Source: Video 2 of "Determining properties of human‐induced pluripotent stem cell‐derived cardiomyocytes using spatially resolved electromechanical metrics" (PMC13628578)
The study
The authors image small tissues of human iPSC-derived cardiomyocytes in microchambers, with and without drugs, and fit a computer model that represents each cell individually, to infer properties of ion channels, contractile machinery and cell-to-cell coupling.

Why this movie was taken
It is an example of mechanical displacement in one tissue, Chip C2 (100% commercial cardiomyocytes, CM1, 12 days in a moulded plastic trough), at baseline with no drug. Top panel ("Experiment"): brightfield video, 4x objective; no fluorescent marker is shown. Each trough has two anchor pillars (round) on either side of the chamber. Bottom panel ("Model"): simulation of the same chip as a single sheet of cells, each a rectangle, 25 by 8 µm at rest; each cell keeps one fixed drawing colour, so colour reports neither voltage nor calcium. The model's beat rate is set by applied stimulation. The printed clock runs from 0.0 to 2.5 s; no scale bar.

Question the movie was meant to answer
How do the tissue and the modelled cells move over time, and how do the two compare?

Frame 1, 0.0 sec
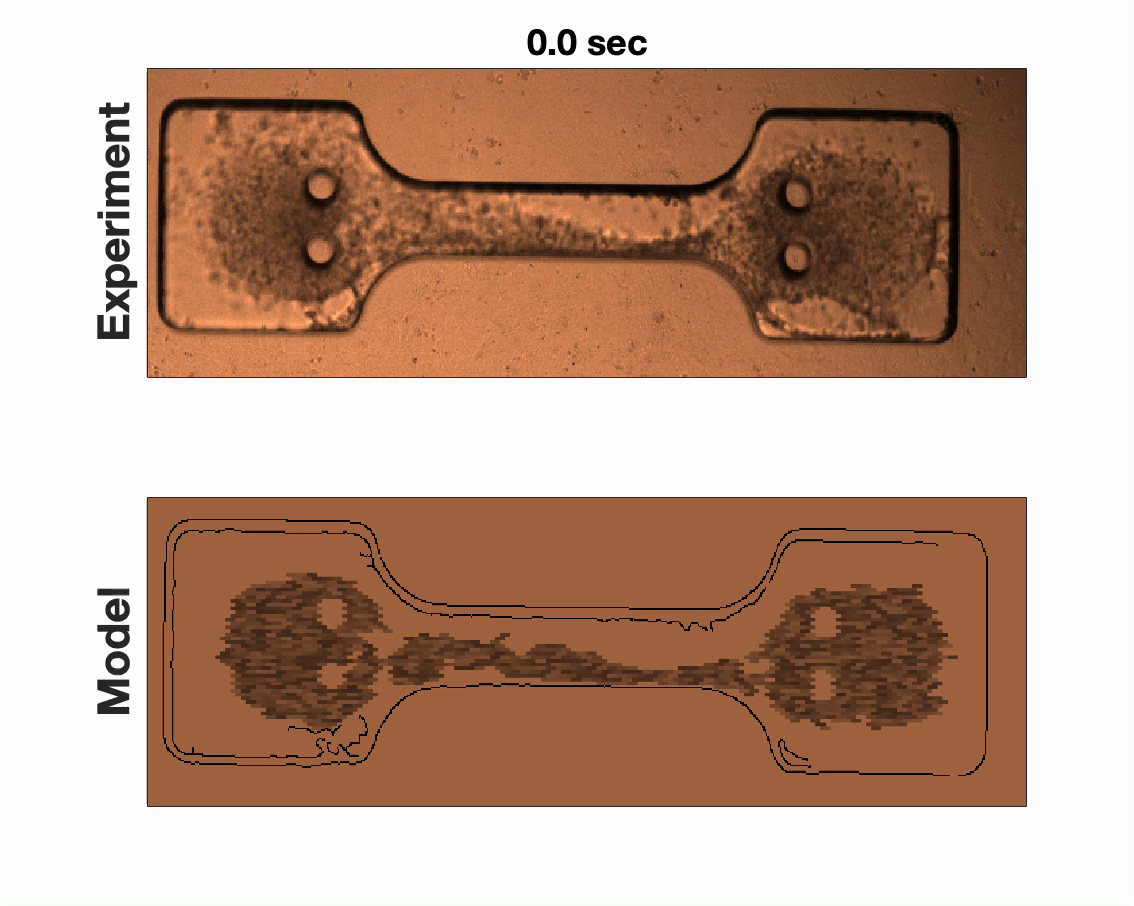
Heart muscle cells derived from human stem cells have gathered into a small dumbbell-shaped tissue, with a dense mass around the pillar pair in each end chamber and a thin strand of cells bridging the channel. In brightfield, thicker and more crowded cells absorb and scatter more light, so the dark masses are probably several cells deep. The bridge is sparser and narrows along one wall in the half farther from the close-up, leaving part of the channel nearly empty.

In such cells, an action potential opens L-type calcium channels, the entering calcium triggers further release from the sarcoplasmic reticulum, and myosin pulls on actin until calcium is pumped away. Gap junctions pass the excitation from cell to cell, while adhesions transmit force to neighbours and pillars. The thin bridge is therefore probably the main electrical and mechanical link between the two masses.

The model reproduces this layout as one sheet of rectangular cells, also with a narrow bridge, but it omits the sparser cells and any depth. The movie will test whether paced model cells shorten and recoil as the unperturbed tissue does. One still frame cannot establish whether either is relaxed; it serves as the reference position for the motion to come.

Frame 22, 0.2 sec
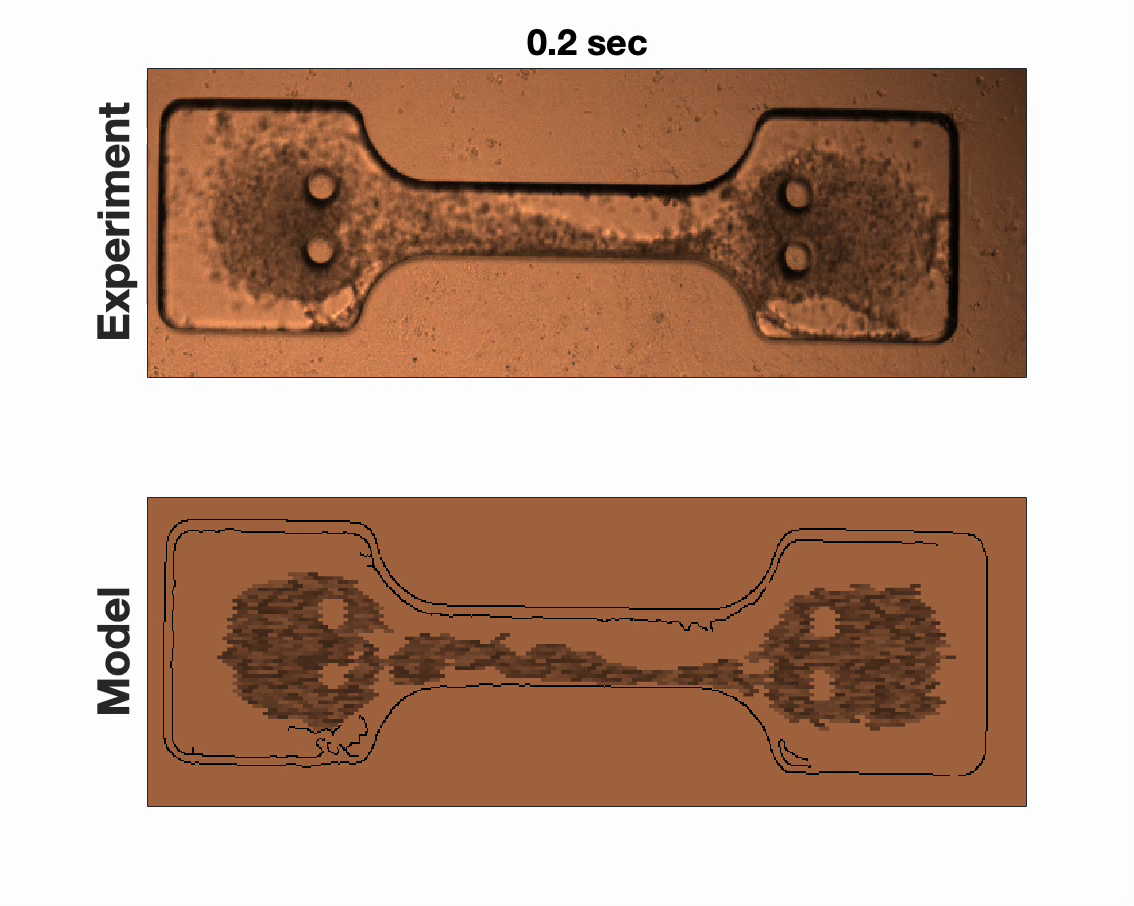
Both masses of heart muscle cells begin to contract at about 0.13 s, after lying still until then. By 0.2 s the outer rim of each mass has drawn inward toward its pillars, and the rims of the cell-poor gaps have shifted as their neighbours pull on them. The near mass also looks slightly darker, probably because shortening cells bunch and thicken. The pillars stay fixed and the tissue between them moves far less than the rims, so the cells are probably shortening against anchored tissue. In similar dumbbell-shaped micro-tissues, cells adhere strongly beneath the end masses and detach along the shaft (PMC10932571).

The sudden onset fits an action potential raising calcium and engaging myosin, although neither voltage nor calcium is imaged. The two ends start within about 0.02 s of each other, which fits electrical coupling but is too close to name a leading end.

The model's cells begin at nearly the same moment and also move inward at both ends. They already travel more than twice as far as the tissue's rims, and only along the chamber axis, whereas the far tissue moves largely across the chamber. Direction and onset therefore agree better than amplitude does.

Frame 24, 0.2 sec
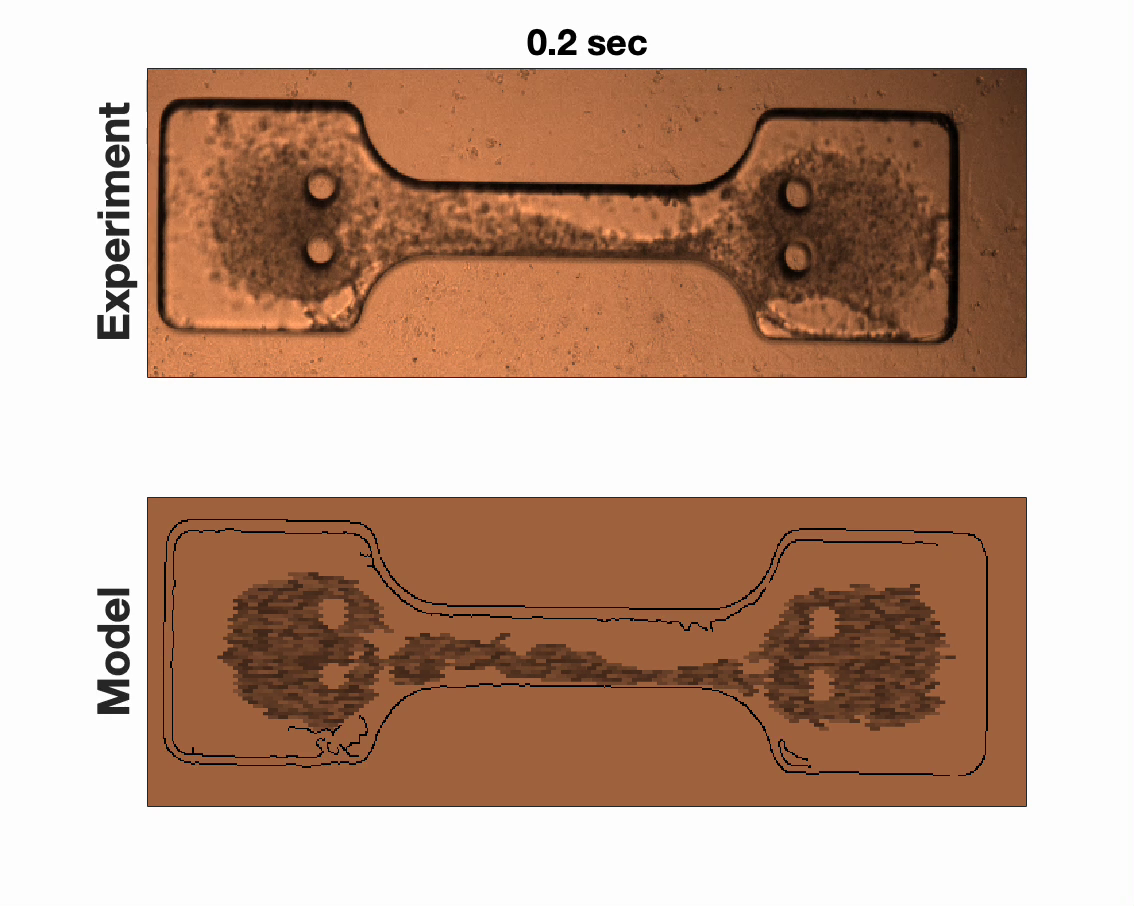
The heart muscle cells are near full shortening in this brief step of about 0.02 s, and different regions no longer move together. At the near outer rim the inward pull has levelled off and may be starting to ease. Cells on the bridge side of the near pillars are still being drawn sideways across the chamber, and the near part of the bridge is still pulled slightly toward the mass. The far outer rim also creeps inward. Myosin is probably still developing force while calcium stays raised, with neighbouring regions pulling against one another, so a region that stops shortening need not have stopped contracting.

The pillars stay put, and each tissue movement here is so small that its direction is more reliable than its size.

The model's outer cells move further inward in the same step, more than any tissue region does. All of them still follow the single direction toward the bridge, so the model shows no comparable division between regions.

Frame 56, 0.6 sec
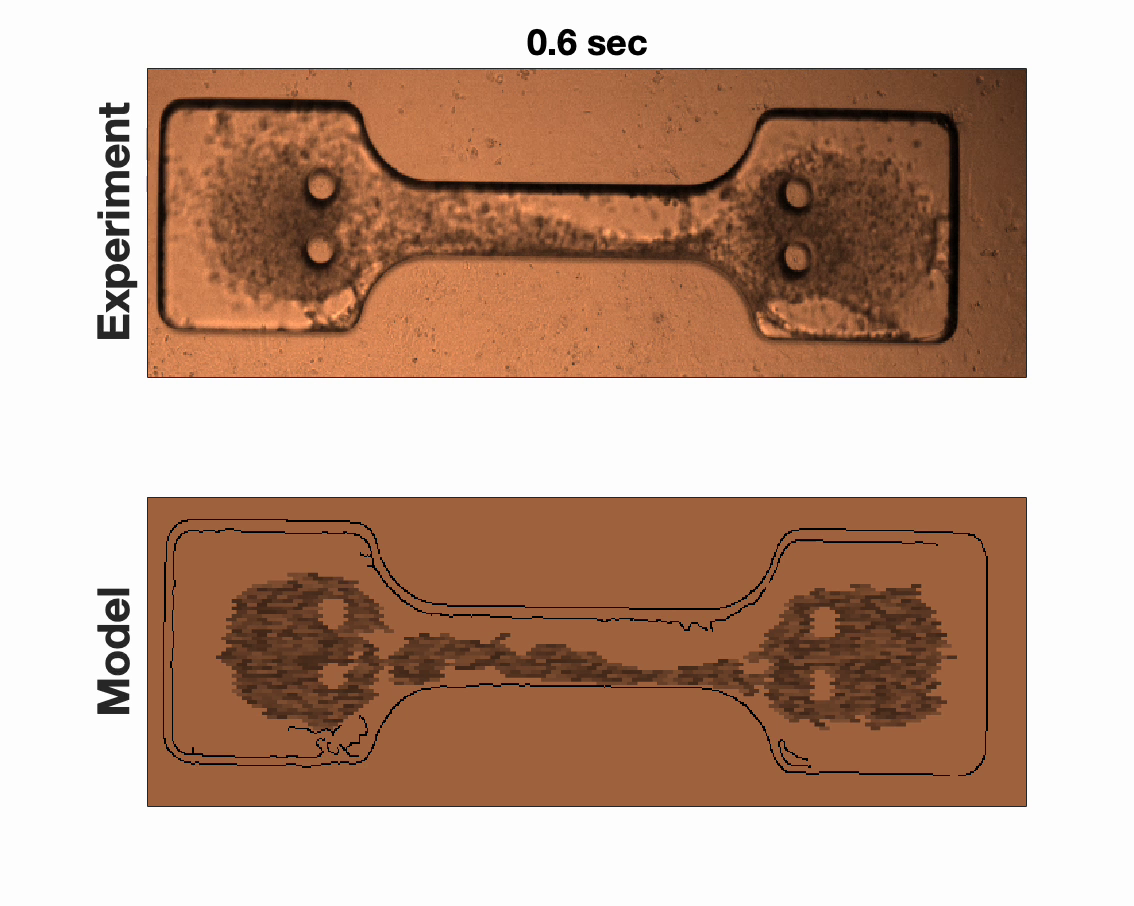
The heart muscle cells hold their contraction until about 0.5 s and then begin to relax, but the regions do not relax together. The near outer rim eases back from about 0.3 s, passes its resting position near 0.4 s and keeps going outward, reaching at 0.5 s a displacement slightly larger than its inward one. The far rim overshoots outward more weakly. Cells on the bridge side of both pillar pairs meanwhile move toward the bridge, which shortens slightly, and the near mass becomes slightly lighter than at rest. Each mass is therefore lengthening along the chamber while the bridge draws in. Its core has probably relaxed first and is being stretched by a bridge and rim that are still shortened, although a passive viscous rebound could contribute.

By 0.55 s these displacements are about half recovered. Calcium is probably being pumped into the sarcoplasmic reticulum by SERCA and out of the cell by the sodium-calcium exchanger, letting troponin block myosin again.

The model's cells peak near 0.37 s at about four times the tissue rims' inward travel, then ease straight back with no outward overshoot.

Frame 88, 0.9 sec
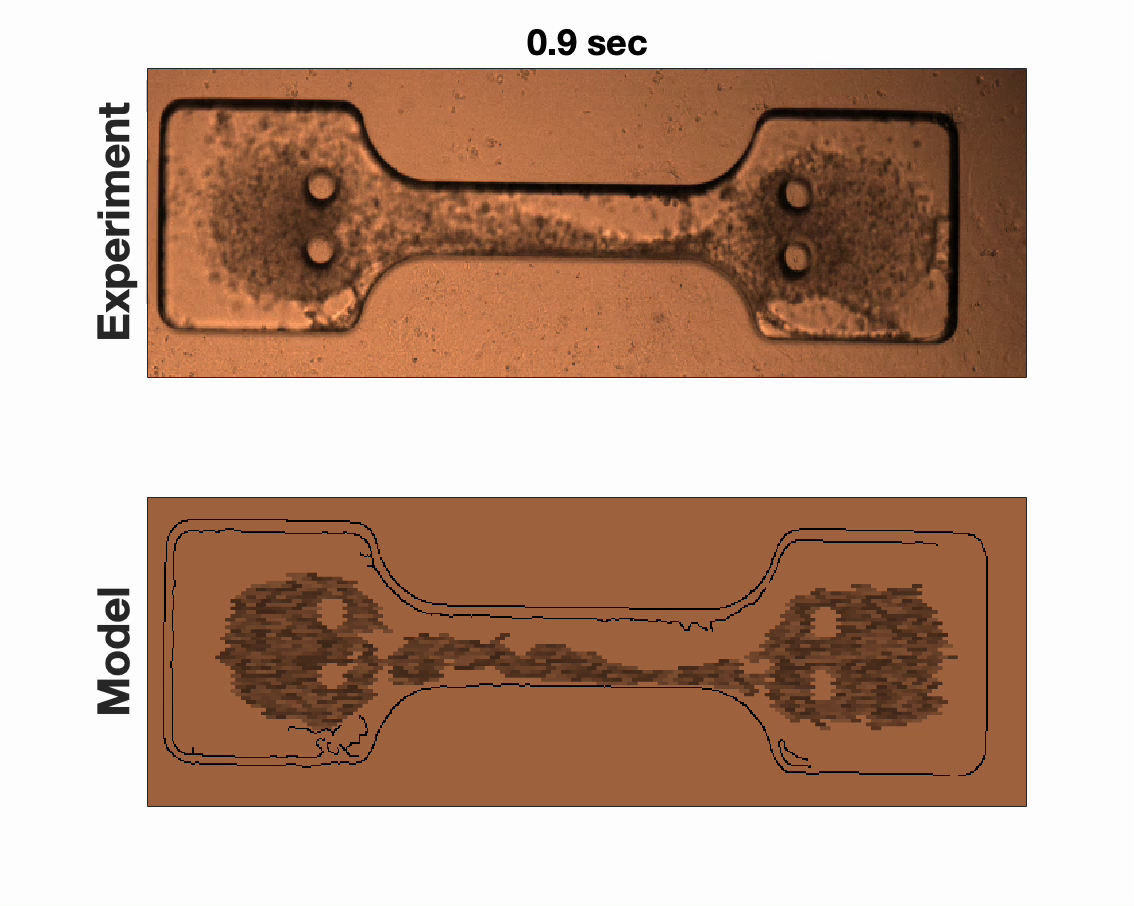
The heart muscle cells finish relaxing early in this interval and then rest. The near outer rim, which had been carried outward past its resting position, returns inward most of the way by 0.6 s and is almost back by 0.7 s. The bridge-side cells of both masses ease away from the bridge over the same time. No further contraction begins by 0.9 s.

The beat therefore lasted about half a second from first shortening to near-complete recovery. Every region settles close to where it began, so the shape change looks elastic, with no visible slippage of attachments. The slow final approach to rest probably reflects the last calcium being cleared and cell contacts and matrix giving up stored tension.

The model's cells lengthen too, but with a longer tail: they still hold a visible part of their inward displacement at 0.7 s and reach rest only near 0.9 s. The tissue therefore completes its recoil sooner than the modelled cells.

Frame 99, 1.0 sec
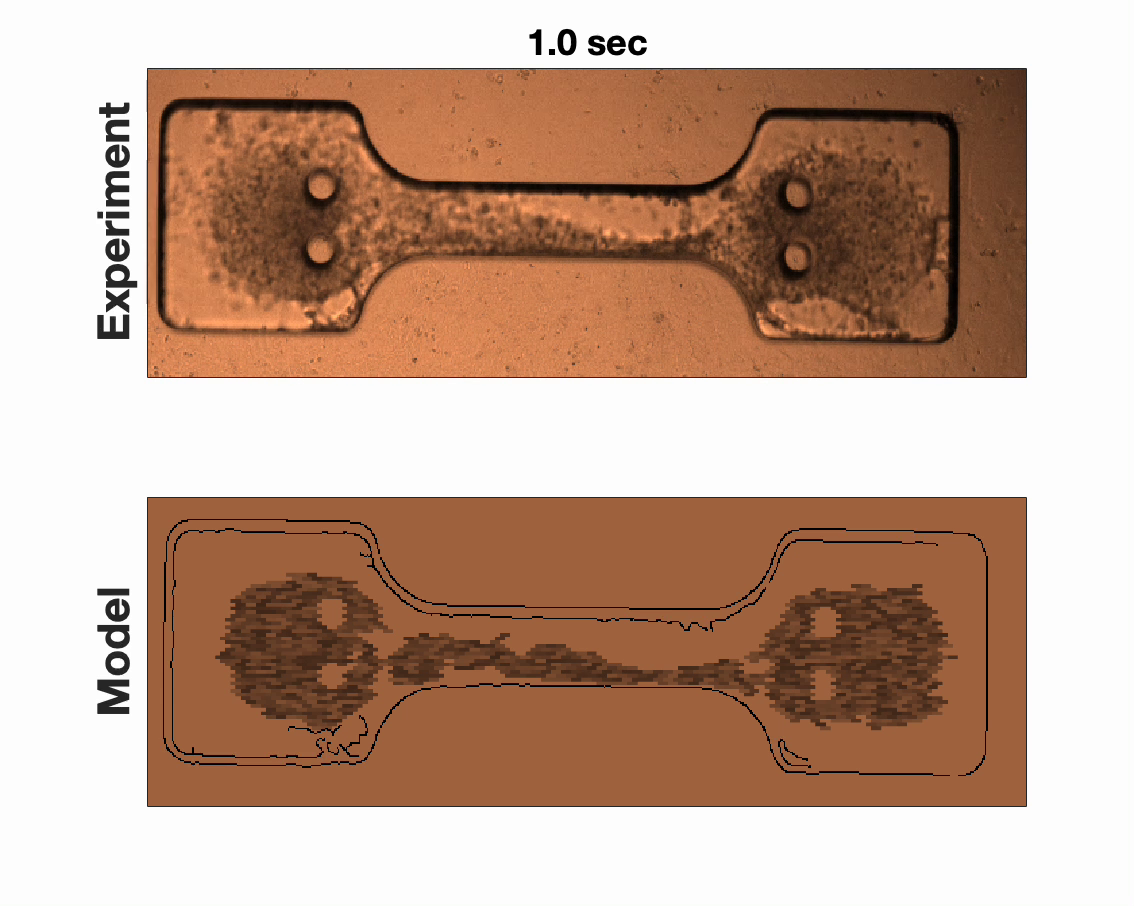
The heart muscle cells remain at rest through this interval, with both outer rims, the bridge and the edges of the cell-poor gaps holding their positions. Brightness flickers from frame to frame, but no region shifts with it, so this is not a beat.

Rest is probably an active balance: calcium is held low by SERCA and the sodium-calcium exchanger, few myosin heads are attached, and steady tension in contacts and matrix keeps the cells spread between their anchors. The membrane may already be drifting toward its next action potential, which brightfield cannot show.

The model's cells have also lost the last trace of their inward displacement, so tissue and model are both at rest.

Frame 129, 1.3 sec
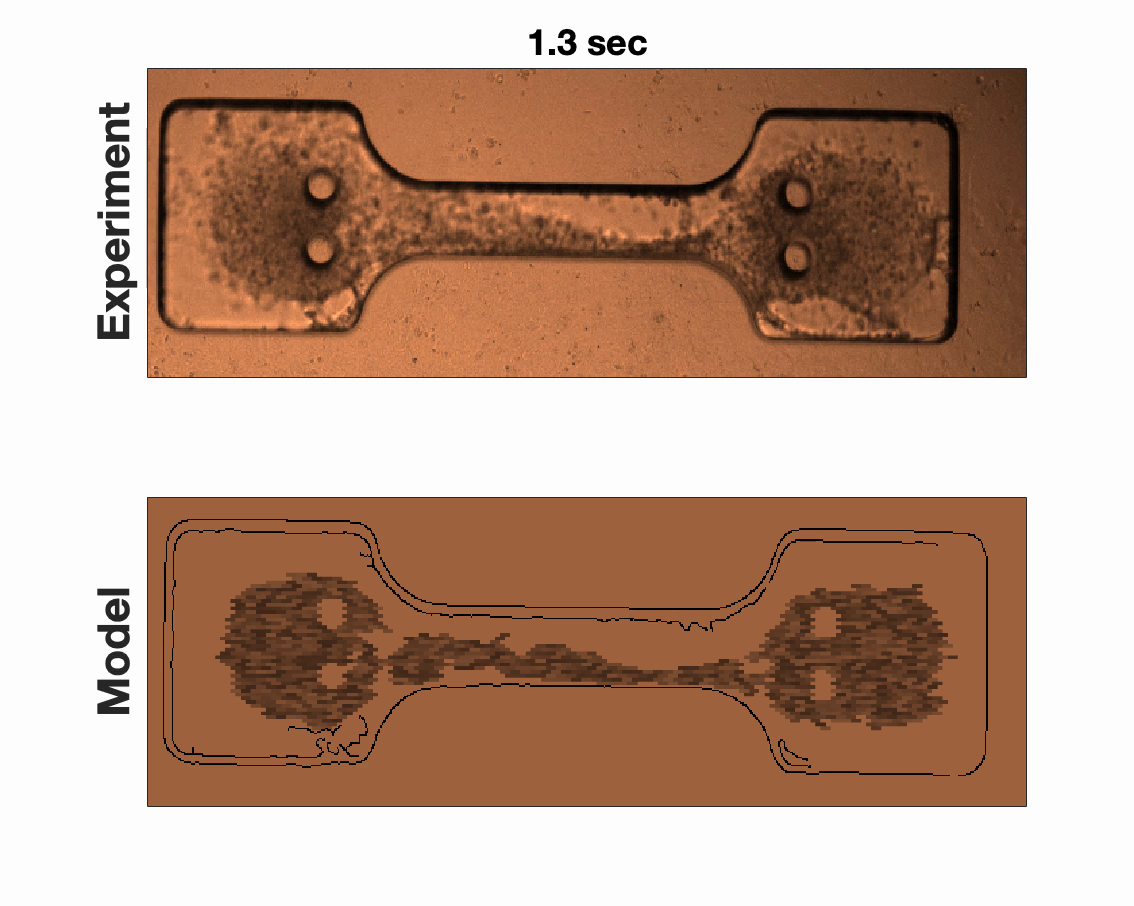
The heart muscle cells stay at rest throughout this interval, with the outer rims, bridge and gap edges unchanged up to 1.3 s. The pause since the first beat's recoil has now lasted longer than the beat itself, so the tissue beats well below 85 per minute and spends more time relaxed than shortened.

With no tissue pacing described, the next beat will probably have to arise from the cells themselves. In other work, the automaticity of iPSC-derived cardiomyocytes is attributed to coupled calcium and membrane clocks (PMC13466060), and weak stabilising potassium current probably lets the resting membrane drift. Such a slow approach to threshold would leave the contractile machinery quiet, as seen here.

The model's cells are also motionless, as expected of paced cells between stimuli.

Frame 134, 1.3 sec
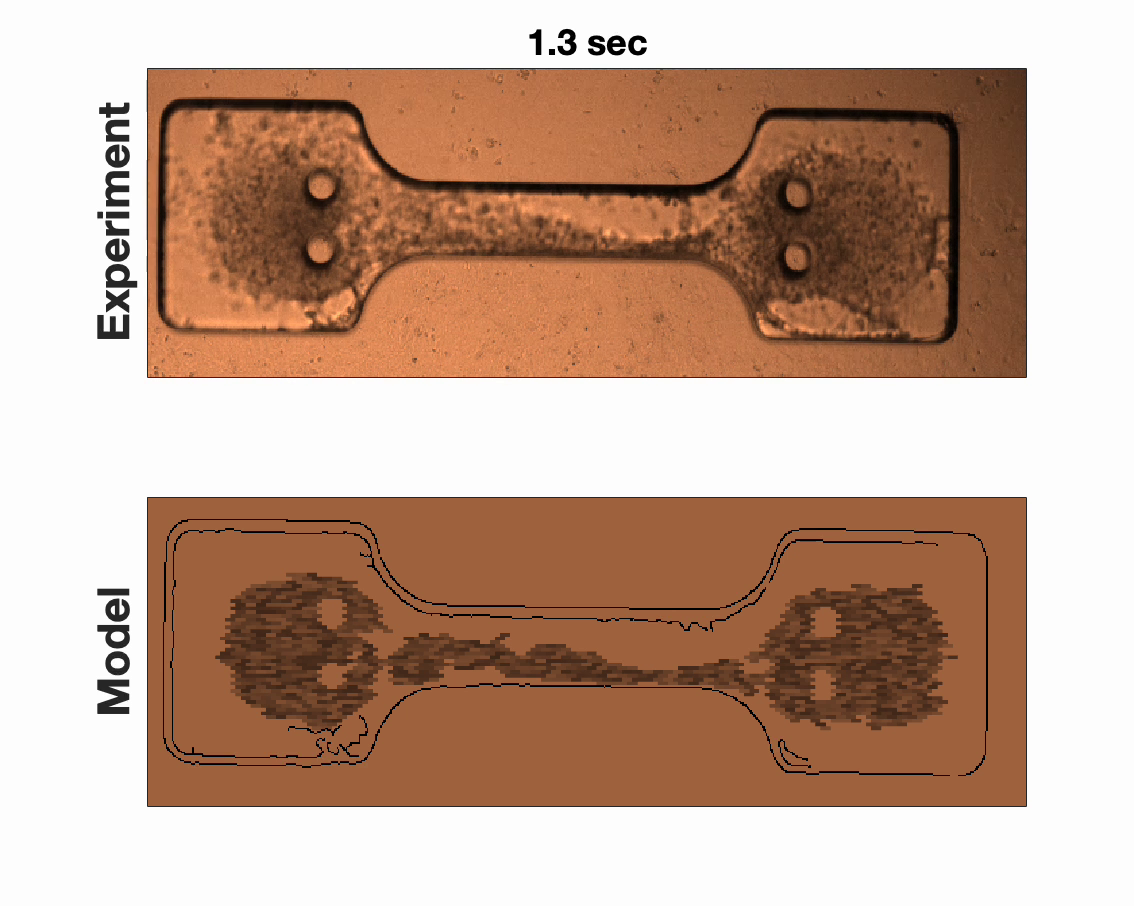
The heart muscle cells stay at rest through this brief step, which lies within the same printed tenth of a second. The outer rims, gap edges and bridge show no movement beyond frame-to-frame flicker. Passive recoil is essentially complete, and any remaining tension is probably steady, balanced between the cells, their contacts and the pillars.

This mechanical quiet does not mean electrical quiet: the membrane may be drifting toward threshold, which brightfield cannot show.

The model's cells are also still, so this step adds nothing to the comparison.

